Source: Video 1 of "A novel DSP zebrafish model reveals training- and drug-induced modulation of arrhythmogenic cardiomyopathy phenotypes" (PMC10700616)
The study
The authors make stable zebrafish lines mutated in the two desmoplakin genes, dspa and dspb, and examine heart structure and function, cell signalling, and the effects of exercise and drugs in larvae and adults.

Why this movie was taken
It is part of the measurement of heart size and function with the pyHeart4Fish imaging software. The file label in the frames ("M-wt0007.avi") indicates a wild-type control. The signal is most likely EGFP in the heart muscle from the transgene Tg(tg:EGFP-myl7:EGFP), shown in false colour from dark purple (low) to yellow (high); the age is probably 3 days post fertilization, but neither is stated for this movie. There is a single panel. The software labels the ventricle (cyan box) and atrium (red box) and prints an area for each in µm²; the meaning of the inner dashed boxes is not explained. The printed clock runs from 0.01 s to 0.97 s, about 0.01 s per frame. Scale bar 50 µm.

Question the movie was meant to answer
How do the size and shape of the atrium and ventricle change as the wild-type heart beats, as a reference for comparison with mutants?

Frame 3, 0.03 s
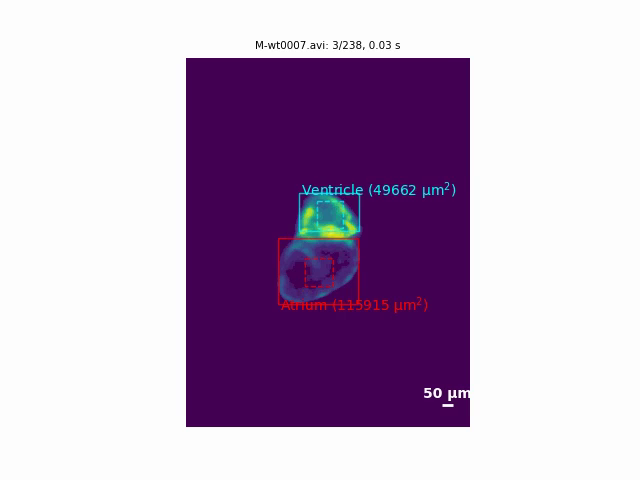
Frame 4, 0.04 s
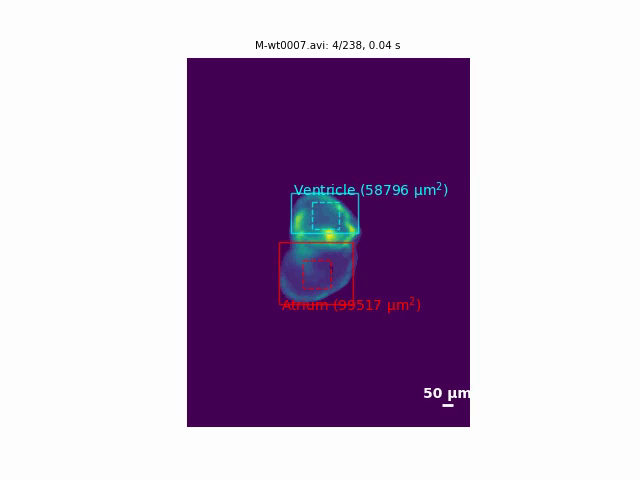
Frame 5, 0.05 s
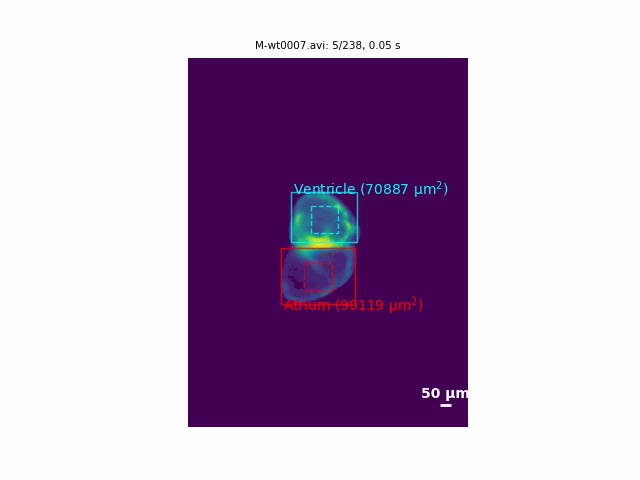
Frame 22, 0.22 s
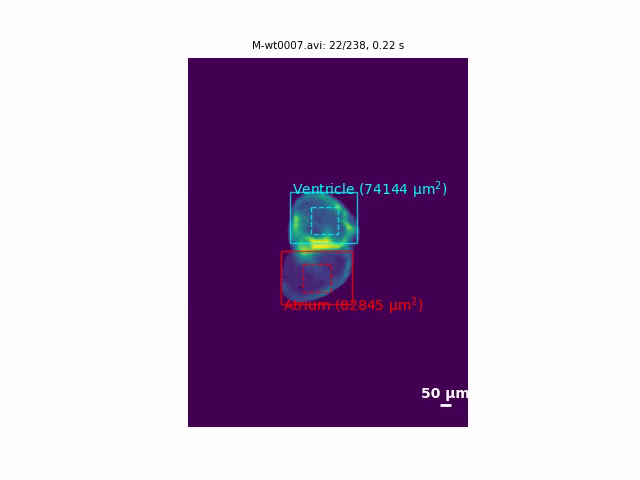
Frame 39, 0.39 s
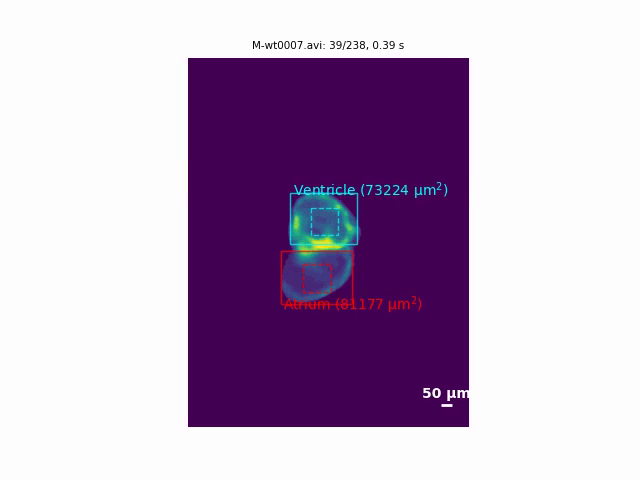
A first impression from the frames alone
The two atrial gaps close and reopen in the same order, as if contraction and relaxation cross the atrium from one side to the other. Seen: when beats are pooled, the left gap has largely closed in frames 42, 55 and 72 (late ventricular systole) while dark patches remain on the right. Both are closed in frames 4, 17, 47 and 64. In early refilling (frames 5 and 69) the gap returns mainly on the left, and the right one becomes clear later (frames 31, 44, 6). Inference: the lag is roughly 0.2-0.4 frame, about 5-10% of a beat, for both closing and reopening, as expected if activation starts near the left side and crosses the atrium. Established knowledge: the impulse enters at the venous inflow, but the inflow is not identified here. If correct, an ordinary myl7:EGFP recording may carry a crude read-out of atrial conduction, relevant to desmosome mutants. A display threshold on tilted or moving tissue could mimic it.

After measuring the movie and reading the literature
Atrial gaps close and reopen left side first
When all the beats of one normal zebrafish heart are overlaid, faint dark patches on the left of the atrium close and reopen about a tenth of a beat before those on the right, but the movie cannot tell a spreading contraction from tissue sliding in the image, helped by a display cut-off.

The tests that would decide the cause are missing or came out against it. Tracking the tissue failed, the atrial outline does not move left-first, and there is no electrical signal or visible inflow.

The order of the gaps themselves is real in this one wild-type heart. The camera takes only about 4.3 frames per beat, but the beat drifts against it, so 238 frames fill the cycle. Sorted by phase, the left gap closes at 0.15 and the right at 0.25 of a beat; the left reopens at 0.59 and the right at 0.71. The order holds in 26 of 26 frames in the closing window and 31 of 32 in the reopening window.

The gaps are largely places where faint signal seems to have been cut to black. Because the right side is brighter at rest, a cut-off could by itself make it reopen later. It should then also close earlier, and it closes later, so a cut-off alone does not explain both. However, the closing lag nearly vanishes at higher brightness and reverses for one pair of regions, and the lower left brightens almost as late as the right. The size of the dimming lag depends on the regions chosen, from about 0.02 to 0.14 beat. The last trace of the right gap also lies beside a drawn box.

A contraction that starts on the left fits the timing map and a left closure that precedes the descent of the bright AV bar. One mutant heart, the only other heart film, shows a smaller left-to-right lag in brightness (0.03 beat rising, 0.06 falling), not strictly ordered across strips. A fold sliding over the left cavity fits the downward-moving edge, the outline timing and the growth of the right gap. I rate the two nearly equal, 45% and 43%.

The source text and legends I read report chamber size, ejection fraction, contractility and rate, not timing within the atrium. The image of Supplementary Fig. 8 could not be displayed and MOESM6 was not opened. Spread of activation from the venous pole across the atrium is established by calcium mapping, and peristaltic atrial motion in fluorescence by PMC3751826. What is left as new is a crude read-out, not a new behaviour. High-speed recordings without a cut-off and with the inflow in view would settle the cause.

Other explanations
A. Tissue moving through the projection (a fold or second wall layer, or glow from the AV side, sliding over the left cavity); about 43%. FOR: the closing edge moves from upper left downwards; outline timing is not left-first; left brightness steps to a plateau near 25-30 and its second rise coincides with the right; growth of the right gap. AGAINST: AV bar almost still at the time; earliest point is not beside the AV canal; similar order in the second heart, though that heart also moves.
B. Display cut-off and unequal baseline brightness alone; about 8%. The right is brighter at rest (about 11 against 3), so a fixed level is crossed later on dimming: this alone could give the reopening order. It predicts the opposite closing order, and half-height lags scaled to each side's own range remain 0.10 (rise) and 0.085 (fall). Those curves still contain the cut values.
C. Overlay, compression, per-frame rescaling or camera read-out; about 4%. Overlay may prolong the right gap. Rescaling acts on both sides at once. Read-out not tested.

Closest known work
Nearest: PMC3751826 (opened by keyword): peristaltic atrial wall motion from inflow tract to AV canal in fluorescent zebrafish hearts at 20-30 hpf (fli1a:EGFP endocardium). Same: a mechanical wave visible in ordinary fluorescence. Differs: tube stage, endocardial label. Left as new: only the phase-sorted gap read-out in a low-frame-rate myl7:EGFP film.
PMC5747520 (opened by keyword): calcium mapping, 36-52 hpf, uncoupled hearts; ring-like activation from inflow.
PMC2430899 (opened by keyword): calcium from sinus venosus across the atrium to the AV canal.
PMC4161048 (opened by keyword): voltage and calcium mapping, 1.5-4 dpf.
PMC7914448 (opened by keyword): dominant pacemaker in the inner curvature at the venous pole by 72 hpf; not located in this movie.
PMC10283270 (opened by keyword): single atrial nuclei tracked through the beat, 3-7 dpf; no activation order in the passages seen.
PMC10126419 (opened by keyword): pyHeart4Fish; conduction score concerns atrium and ventricle; no within-atrium timing in the passages seen.

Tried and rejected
Optical-flow tracking: discarded, closure error 7.8 px. Outline timing by angle: valid as far as it goes, came out against left-first order, with displacements of only a few pixels in most directions. Box-edge period estimate failed; replaced by principal components, whose region includes the atrium, so phase is not fully independent of the signal. First mutant regions gave a left signal of opposite sign (brightness falls), probably because the region met the moving bright rim; replaced by strips away from it, a choice made after seeing that result. Bootstraps hold the phase fixed, so intervals are too narrow. No exactly repeated frames found. A 2-px jitter of the panel edge was not corrected. The printed clock implies about 23 beats per second, not credible, so lags are in beats.

